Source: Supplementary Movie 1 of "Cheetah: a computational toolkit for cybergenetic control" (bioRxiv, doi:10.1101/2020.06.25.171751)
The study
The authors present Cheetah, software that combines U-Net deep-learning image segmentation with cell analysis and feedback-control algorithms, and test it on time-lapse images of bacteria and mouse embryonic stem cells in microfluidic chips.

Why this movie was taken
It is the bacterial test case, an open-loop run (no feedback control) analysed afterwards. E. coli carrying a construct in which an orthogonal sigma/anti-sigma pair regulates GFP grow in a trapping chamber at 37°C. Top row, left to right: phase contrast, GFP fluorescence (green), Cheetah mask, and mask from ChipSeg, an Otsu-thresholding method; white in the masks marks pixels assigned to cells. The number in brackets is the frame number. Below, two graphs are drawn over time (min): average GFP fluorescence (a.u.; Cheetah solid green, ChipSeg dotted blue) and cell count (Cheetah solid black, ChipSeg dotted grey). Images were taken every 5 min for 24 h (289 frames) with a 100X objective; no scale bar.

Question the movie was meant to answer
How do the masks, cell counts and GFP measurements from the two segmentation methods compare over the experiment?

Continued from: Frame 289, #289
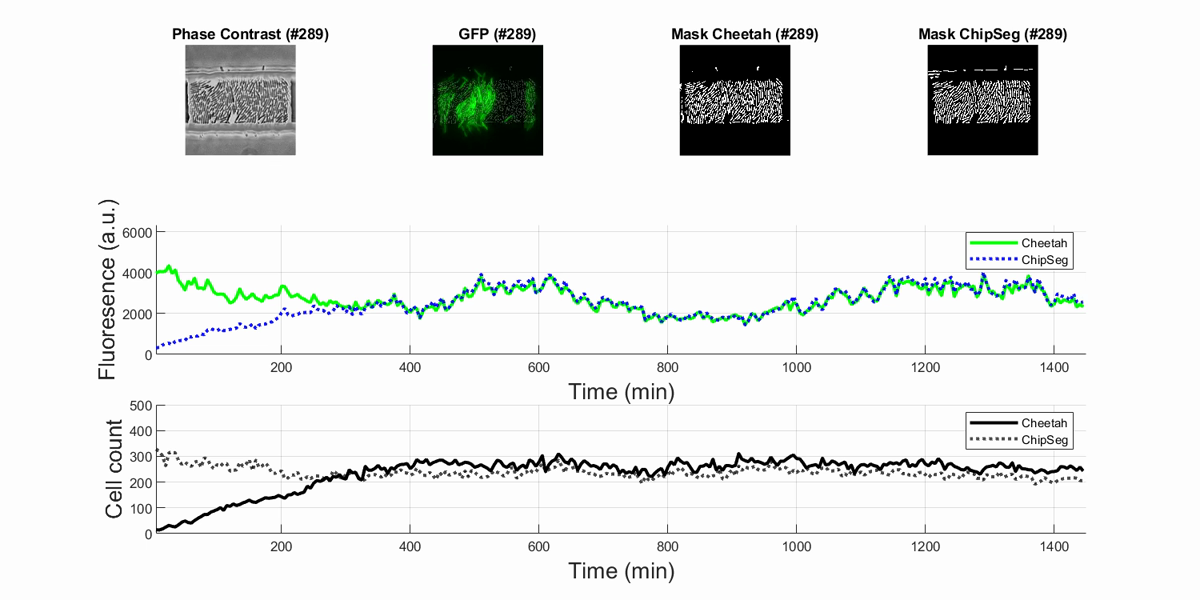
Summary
In this construct, free sigma factor probably drives GFP transcription and its anti-sigma partner restrains it. Each cell's GFP then reflects synthesis against dilution by growth, with no feedback correcting drift. About sixteen bright founders at one end of the trap doubled in roughly 30 min at first, but cells soon spilled over the open sides, so the count reached only about 120 by 135 min and 195 by 245 min. By about 360 min they had filled the trap. After that, Cheetah's count mostly stayed at 225–310. Packed cells kept moving toward both open sides, at a pace equal to at least one doubling every 55–100 min, while gaps opened and closed and rods appeared in the channels, so growth balanced outflow.

Mean GFP fell from about 4000 to 2500 during early expansion, far less than sevenfold dilution would give, so synthesis continued. It reached about 2000 near 415 min, stayed high (3000–3800) from about 510 to 615 min, and sank to 1500–2000 between 765 and 920 min. A second high phase (2800–3700) ran from about 1145 to 1360 min before GFP ended near 2400. Expression was patchy, probably along lineages, and late on a nearly non-fluorescent block spread through the founder half.

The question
The methods disagree strongly while the trap is sparse and largely agree on GFP once it is full. At #1 Cheetah outlines the founders but fuses some, counting about a dozen; ChipSeg also marks bare floor and walls, reporting about 330 objects, and GFP near 300 against 4000. By #50 the values approach each other as cells cover the floor. From about 350 min the GFP traces nearly coincide (#145, #217, #289), with ChipSeg reading about 2–6% higher from 420 min on. Counts cross near 300 min, then ChipSeg usually reads about 10–20% lower, probably by merging neighbours, while still marking walls. Cheetah has its own smaller error, marking the far-end wall as cells from about #73. The movie answers the comparison clearly. It answers accuracy only partly: ChipSeg's early errors are obvious, but crowded counts lack manual ground truth.

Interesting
First, mean GFP swings about twofold over many hours at nearly constant cell number, the two high phases centred roughly 690 min apart. The outward movement of cells does not vary in step, so changing dilution is an unlikely cause and changing synthesis a likelier one. What changes it is not clear: circuit drift, medium, or a few lineages taking over the trap. Parallel traps would separate these, since shared causes should move them together; a constitutive second reporter would control for growth and focus.

Second, bright and dim cells form coherent patches that move, ending with a dim block that grows from about a tenth of the trap's length at #253 to nearly a third at #289. Relatives probably inherit GFP or regulator levels; plasmid loss or mutation could explain near-zero GFP, and in other E. coli circuits burdensome functions are lost by mutation and selection (PMC9649629). I am confident of the block, less of heredity. Lineage tracking, and sequencing recovered dim cells, would test it.

Third, one undivided fluorescent filament lay across nearly the whole mid-trap from about #115 to #171, and long rods also extended into the channels (around #109 and #205). Stress or expression burden may block their division; the channel rods could also be end-to-end cells. Membrane and DNA stains, or an SOS reporter, with a circuit-free control strain, could tell.

